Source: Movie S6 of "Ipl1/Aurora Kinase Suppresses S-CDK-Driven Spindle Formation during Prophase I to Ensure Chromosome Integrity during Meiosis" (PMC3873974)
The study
The authors film budding yeast (SK1 diploids) going through meiosis and ask how spindle formation is coordinated with DNA repair and chromosome changes, and what the Aurora kinase Ipl1 does in this. They compare strains with normal Ipl1 to strains depleted of it, in several arrest mutants.

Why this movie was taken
It shows the dmc1Δ strain with Ipl1 not depleted, the comparison for dmc1Δ cells lacking Ipl1. Without Dmc1, meiotic double-strand breaks are not repaired and the DNA damage response is strongly induced. Live cells in a microfluidic chamber; maximum intensity projections. Top left (label 594): H2B-mCherry, chromatin in the nucleus. Top right (label 523): Tub1-GFP, tubulin. Bottom right: merge, H2B magenta and tubulin green. Bottom left: empty apart from the scale bar, 2 µm. 13 frames; the printed clock runs from 0 to 2 h, so about 10 min apart on average. The paper gives imaging in this experiment as 8–11 h of the meiotic time course.

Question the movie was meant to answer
What do tubulin and the nuclei do over time in dmc1Δ cells with Ipl1 present, and do any cells form spindles?

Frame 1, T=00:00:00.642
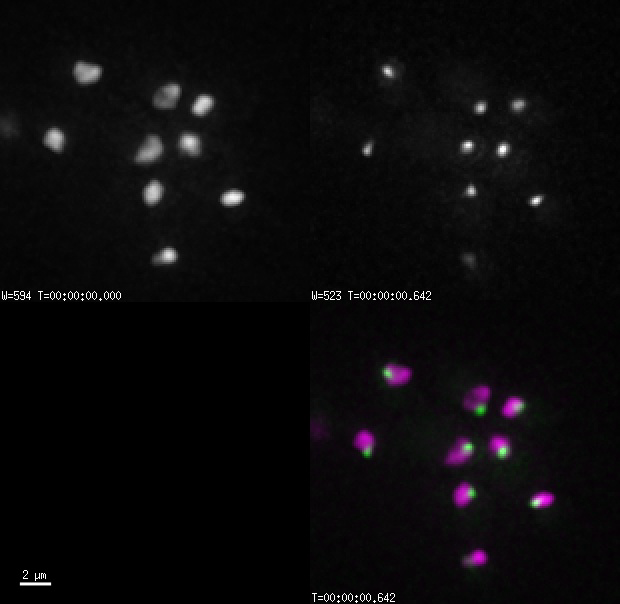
These SK1 cells are in meiosis, 8 h or more after induction, and each should be holding its chromosomes in one nucleus. Yeast keeps its nuclear envelope intact, so microtubules grow from spindle pole bodies embedded in it. In meiotic prophase the duplicated poles normally stay side by side while Dmc1 helps repair programmed double-strand breaks using the homologous chromosome. Repair then allows Ndt80 to switch on and CDK activity to rise, so that the poles separate and the meiosis I spindle forms. Without Dmc1, breaks persist, and in other work Mec1/Tel1 and Mek1 signalling holds cells in prophase by restraining Ndt80. The experiment asks whether poles stay together under this arrest when Ipl1 is present.

At the start the cells look arrested before spindle assembly. All nine clearly visible nuclei have a single, undivided H2B-mCherry mass, and each carries one compact Tub1-GFP focus at its edge, much weaker in one cell. This fits short microtubules gathered around unseparated poles. No cell shows a bar of tubulin spanning its chromatin. A few foci are slightly elongated; these are probably short microtubules, though a very short spindle, or one seen end-on in the projection, cannot be excluded. The poles themselves are unlabelled, so their pairing is inferred.

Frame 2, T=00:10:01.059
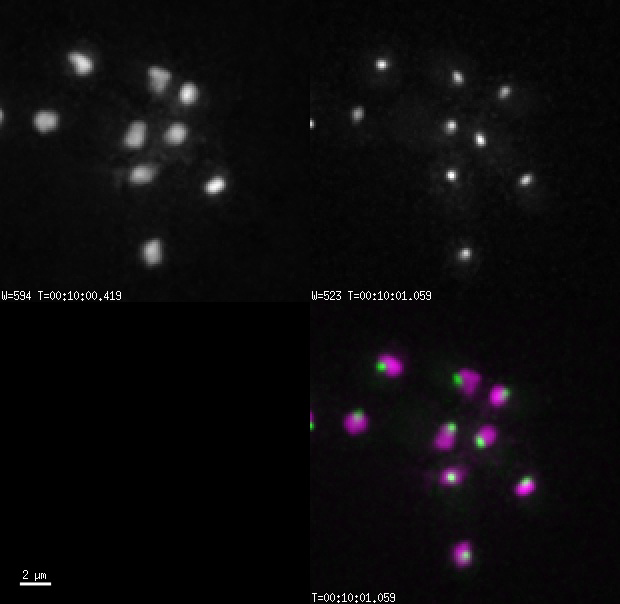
The cells remain held before spindle assembly. Ten minutes on, all nine nuclei still have one chromatin mass and one compact Tub1-GFP focus, with no bar between separated poles. A tenth nucleus entering at the edge of the field also shows a single focus. This fits paired poles under a continuing prophase arrest, though ten minutes is too short to show that the arrest is stable.

The nuclei are not static. The focus has moved to the opposite side of the chromatin in the leftmost complete nucleus, and from the edge to over the chromatin in another, while several chromatin masses have changed outline. These changes differ between neighbours, so shared drift cannot explain them. Whole nuclei probably turn and deform; in other work, actin pulls on telomeres through the nuclear envelope during meiotic prophase.

The lowest cell's weak focus is now distinct, perhaps because it came into focus or gained microtubule polymer, but it is not a spindle.

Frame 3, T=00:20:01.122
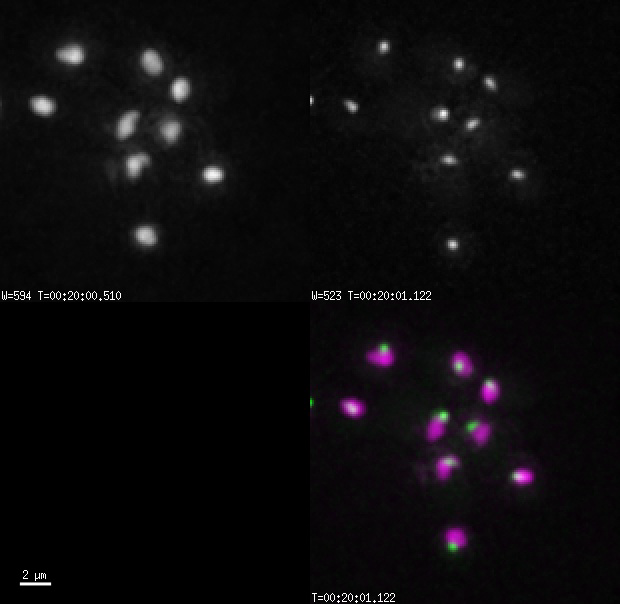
The arrest holds at 20 minutes. All nine complete nuclei keep one chromatin mass and one Tub1-GFP focus, so no cell has built a clear spindle or begun dividing its chromosomes.

Because spindle pole bodies sit in the nuclear envelope, the focus also serves as a landmark for nuclear orientation. It has moved from over the chromatin to its edge in the lowest cell, and the opposite way in two upper nuclei, while chromatin outlines have changed, one becoming hooked. This strengthens the case for nuclear turning and deformation, although poles sliding relative to the chromatin could contribute. In other work, prophase chromosome movements take seconds, so ten-minute sampling cannot show the path.

Several foci, especially in the central cells, are now slightly elongated but remain under about 1 µm. These are probably small changes in short microtubules at paired poles; a very short spindle is possible, and only sustained lengthening would support it.

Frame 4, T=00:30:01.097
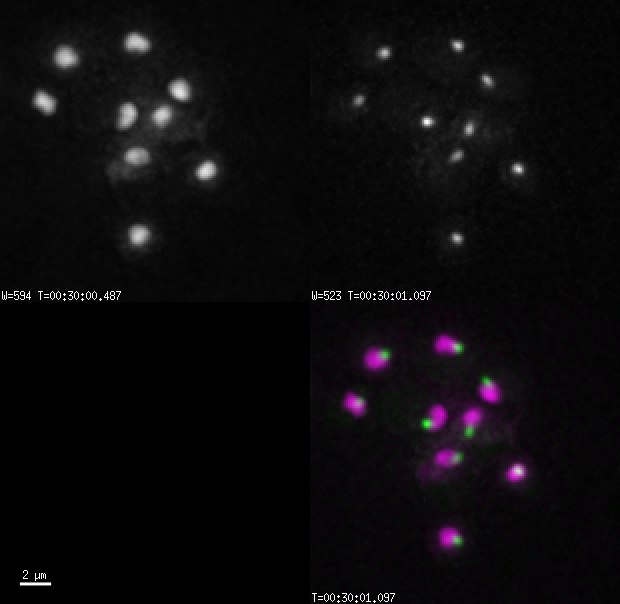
The cells still have not started spindle assembly at 30 minutes. All nine nuclei keep one chromatin mass and one Tub1-GFP focus, and the elongation seen at 20 minutes has not progressed. The focus of the left central cell is now compact, while those of its two neighbours remain short and slightly stretched. A growing spindle should lengthen and extend across the chromatin, so this favours small fluctuations of short microtubules at paired poles, though a stalled, very short spindle is not excluded.

The nuclei keep reorienting. In the left central cell the focus has crossed to the opposite side of the chromatin, and in its right-hand neighbour it has moved round to another edge. The hooked chromatin below has become oval. In several nuclei the focus extends past the H2B-mCherry edge, as expected if microtubules start at poles in an envelope that the chromatin does not completely fill. Movement therefore continues without division, consistent with prophase arrest.

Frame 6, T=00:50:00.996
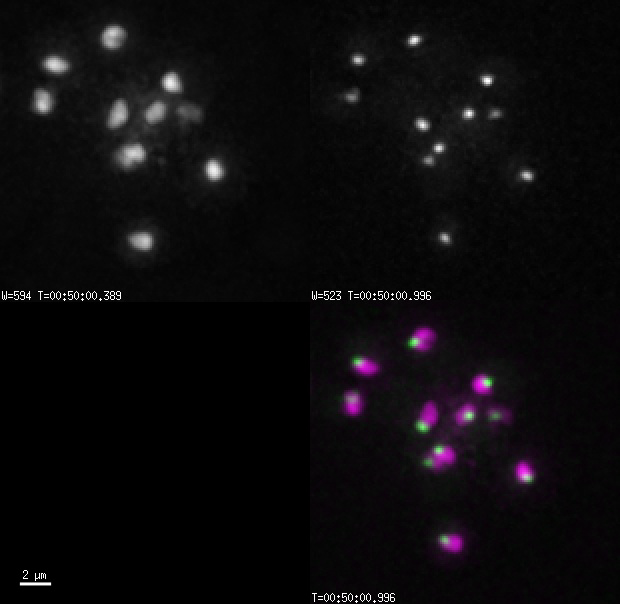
The cells remain in arrest, still without a recognisable spindle at 50 minutes, while their nuclei keep reorienting. In the left central nucleus the Tub1-GFP focus crossed the chromatin by 40 minutes and has since returned to the other side; in the top nucleus it has switched edges. Such reversals suit turning nuclei with paired poles better than progressive pole separation.

The lower central nucleus now seems to have two foci about 1 µm apart, which could suggest separating poles. However, no tubulin bar joins them, and the weaker focus lies over a dim chromatin patch that was already beside this nucleus at 30 and 40 minutes. It is more probably a second, overlapping nucleus coming into focus, though a short spindle cannot be ruled out. Another dim chromatin mass, beside the right central nucleus, now shows its own focus. The earlier count of nine nuclei therefore probably missed these two out-of-focus neighbours.

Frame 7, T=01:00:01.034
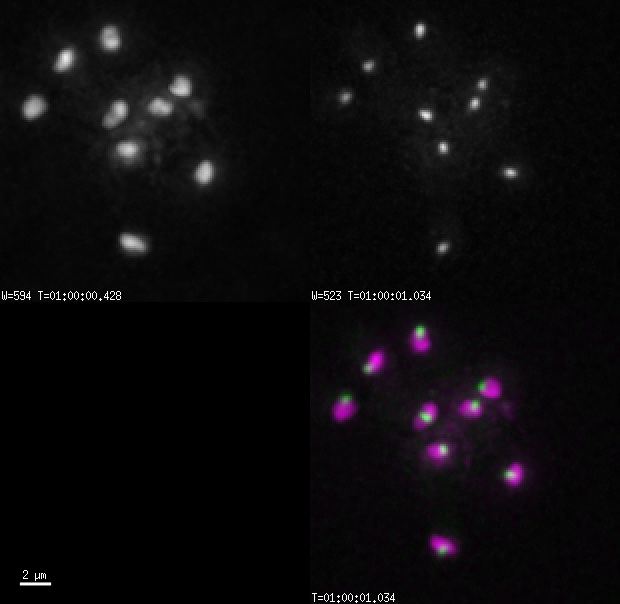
The arrest has now held for the full hour: each of the nine clear nuclei keeps one chromatin mass and one Tub1-GFP focus. The lower central nucleus, which seemed to have two foci at 50 minutes, has one again. Separating poles should have moved further apart with a tubulin bar between them, so the loss of the weaker focus favours an overlapping nucleus that has left the focal range. The H2B-mCherry signal there agrees: it fell from about 1.4 times that of a typical nucleus to about 1.1 times, whereas poles that part and return would leave it unchanged. The dim nucleus beside the right central one has also nearly vanished, along with its focus, as expected if it moved out of focus.

Nuclear turning continues. The focus has crossed to the opposite side of the chromatin in the upper right nucleus and shifted round the edge in the top, upper left and lowest nuclei. Foci in the left central and rightmost nuclei are slightly elongated but still under about 1 µm, within the earlier fluctuations. Persistent break signalling is probably still preventing pole separation. Ipl1 may be helping, because in other work it prevents spindle assembly in meiotic prophase (PMC5733479), but neither activity is measured here.

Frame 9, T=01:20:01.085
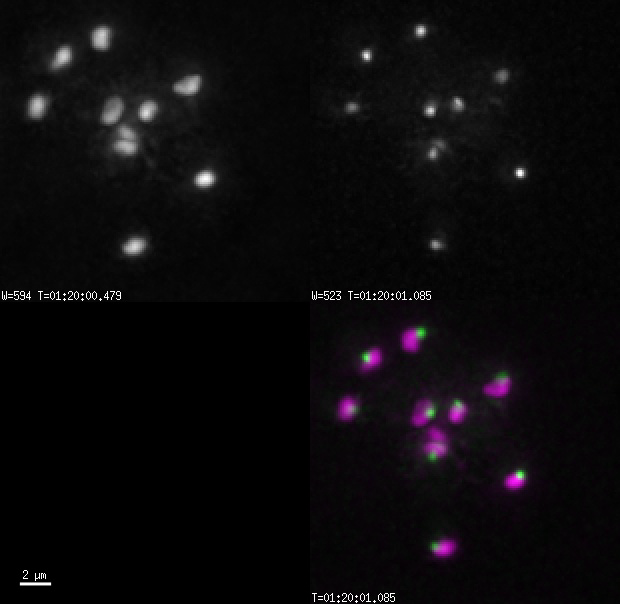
The prophase arrest still holds at 80 minutes, with no recognisable spindle. The left central and rightmost nuclei, whose Tub1-GFP foci were slightly elongated at 60 minutes, now have compact ones, as expected if short microtubules at paired poles fluctuate rather than extend. The top nucleus's focus became faint and diffuse at 70 minutes, then compact again, probably by leaving and re-entering focus, although brief microtubule loss and regrowth is possible.

Since 70 minutes the lower central site has shown two chromatin lobes, which could suggest division. However, its total H2B-mCherry signal has risen to about 1.5 times that of a typical nucleus, whereas a dividing nucleus would share out an unchanged amount. The brighter focus lies on the outer side of the lower lobe, with weaker tubulin about 0.7 µm away toward the junction, and no spindle spans both lobes. A second nucleus overlapping in depth is therefore more likely. It need not be the neighbour suspected at 50 minutes: the lobes are now stacked toward the central pair, whereas that dim patch lay on the far side. A lobed nucleus with a very short spindle is not strictly excluded.

Foci keep changing sides, notably in the upper right and lowest nuclei, so nuclear movement continues under the arrest.

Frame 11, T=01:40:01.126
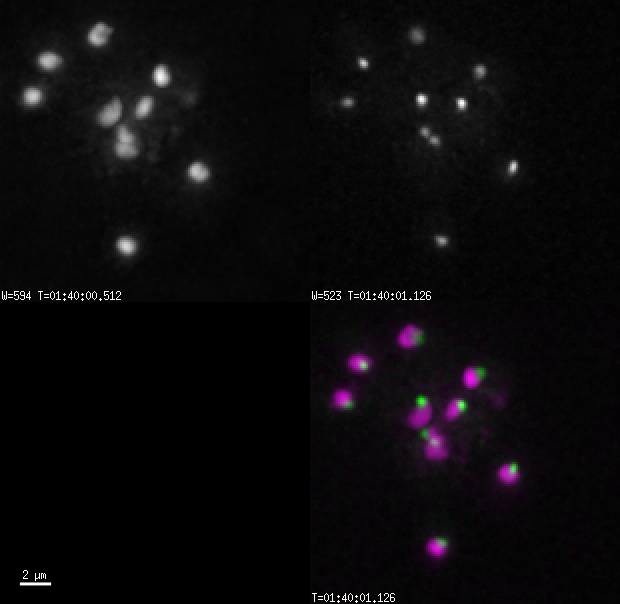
The arrest still holds at 100 minutes. Eight of the nine clear nuclei keep one chromatin mass and one Tub1-GFP focus, and none has a bar spanning its chromatin. The rightmost nucleus's focus is slightly elongated again and has changed direction since 90 minutes, but it stays under about 1 µm, so its microtubules are probably fluctuating rather than forming a spindle. The top and upper right foci faded at 90 minutes and have since partly recovered, probably through depth changes.

The two-lobed chromatin below the central pair now carries two similar foci about 0.8 µm apart. Their spacing was roughly 1.3 µm at 90 minutes, and both now lie toward the upper lobe instead of on different sides. Two overlapping nuclei, each with paired poles, explain this better than an elongating spindle, and the site still holds about 1.5 times the chromatin signal of a typical nucleus; a short spindle remains possible.

Nuclei keep turning and moving: the focus has switched sides in the upper left and lowest nuclei. The upper right nucleus has shifted by about 1.6 µm relative to the field, at least twice as far as any other clear nucleus. Without a cell outline, this could be the nucleus moving inside its cell or the whole cell shifting. The changing orientations show that nuclei stay mobile while division remains blocked.

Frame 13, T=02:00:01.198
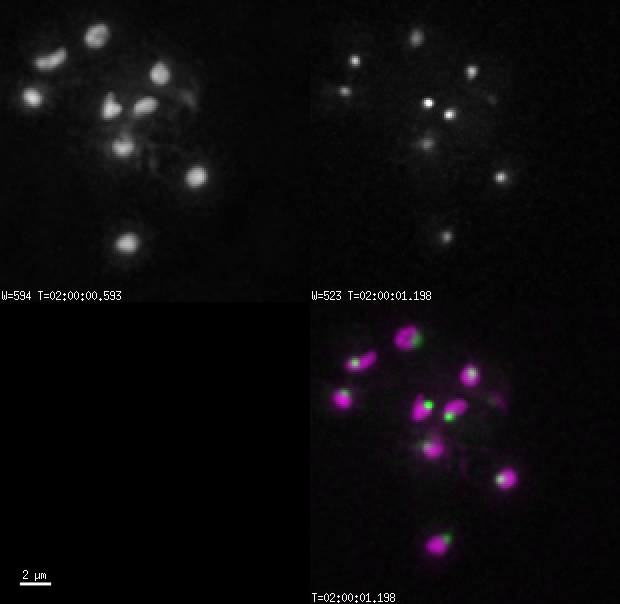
The cells end the two hours still arrested, and none has built a recognisable spindle. All nine clear nuclei keep one Tub1-GFP focus. The rightmost nucleus's stretched focus is compact again, so its elongation never led to a spindle. The lower central pair of foci persisted at 110 minutes, about 0.7 µm apart, but now one blurred focus and one chromatin mass remain. The chromatin signal there has dropped from about 1.5 times to 1.1 times that of a typical nucleus, so a whole overlapping neighbour probably moved out of focus; poles that separated and returned would not remove chromatin.

Nuclei still deform and turn. The upper left chromatin has stretched into a bent rod about 2 µm long, but its single focus lies toward one end with no tubulin along it, so this is probably deformation rather than division. The right central focus has changed sides. The left central focus went faint and diffuse at 110 minutes and is now sharp on the opposite side, as expected if turning carried it through a different depth, although brief microtubule loss and regrowth is possible.

Unrepaired breaks probably keep the poles paired through prophase signalling. Ipl1's contribution can only be judged against the depleted dmc1Δ cells, which are not shown here.

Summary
In meiotic yeast, microtubules grow from spindle pole bodies embedded in the nuclear envelope. The duplicated poles normally stay paired through prophase. They separate after break repair, when Ndt80 and CDK activity rise. In other work, unrepaired breaks in SK1 dmc1Δ cells keep Mec1/Tel1 and Mek1 signalling active and restrain this switch (PMC6289461), and Ipl1 itself prevents spindle assembly in meiotic prophase (PMC5733479).

From 0 to 120 min, the nine clearly followed nuclei appeared to stay in this pre-spindle state. Each kept undivided chromatin and usually one compact Tub1-GFP focus, probably short microtubules at paired poles. Foci that stretched at 20, 60 or 100 min stayed under about 1 µm and later became compact again.

The nuclei were not inert: foci repeatedly changed sides and chromatin outlines bent, including a rod-shaped mass at 120 min. The lower central site showed two foci at 50 min and again from 80 to 110 min, with two chromatin lobes at 70 and 80 min. An overlapping neighbour is the likeliest explanation, because the site then held about 1.4 to 1.6 times the H2B-mCherry signal of other nuclei and fell back to about 1.1 times at 60 and 120 min.

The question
With Ipl1 present, dmc1Δ cells kept compact tubulin foci and undivided nuclei, and none formed a recognisable spindle. The movie answers this fairly clearly for eight nuclei: the 0, 20, 50, 80 and 120 min frames show no lasting bar and no chromatin division. The answer is only partial for the lower central site, where two foci came and went (50 and 80 min). Very short spindles, or spindles seen end-on, cannot be excluded because the poles are unlabelled and the images are projections sampled every ten minutes. The movie covers few cells and two hours, and cannot by itself show that Ipl1 prevents spindle formation. In the study's matching movie of Ipl1-depleted dmc1Δ cells, many cells already carry tubulin bars about 2–4 µm long in the first frame. Such spindles would be obvious here, so the contrast supports a restraining role for Ipl1.

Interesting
1. Nuclei keep turning and deforming during the arrest; the left central focus, for example, changed sides repeatedly. Actin may still be pulling on telomeres, which in other work deforms the nuclear envelope (PMC8656277). I am fairly sure of the movement but unsure of its cause. Second-scale imaging with latrunculin, or in csm4Δ or ndj1Δ cells, would test it.

2. Tub1-GFP foci lengthen slightly and shorten again, some fade and recover within 10 to 20 min (the top nucleus at 70 and 90 min, the left central at 110 min), and the lower central pair appears and disappears. This could be microtubule turnover, changes in focus or, less likely, brief pole separation. My confidence is low to moderate. Labelled poles (Spc42), a cell-outline marker and unprojected z-stacks would distinguish these.

3. Some chromatin masses show dim notches or hollows, such as the top nucleus at 50 and 120 min. These could be the nucleolus, which often looks histone-poor, or gaps between condensed chromosomes. My confidence is low, since the detail is near the resolution limit. A nucleolar marker such as Nop1, with higher-resolution imaging, would test this.

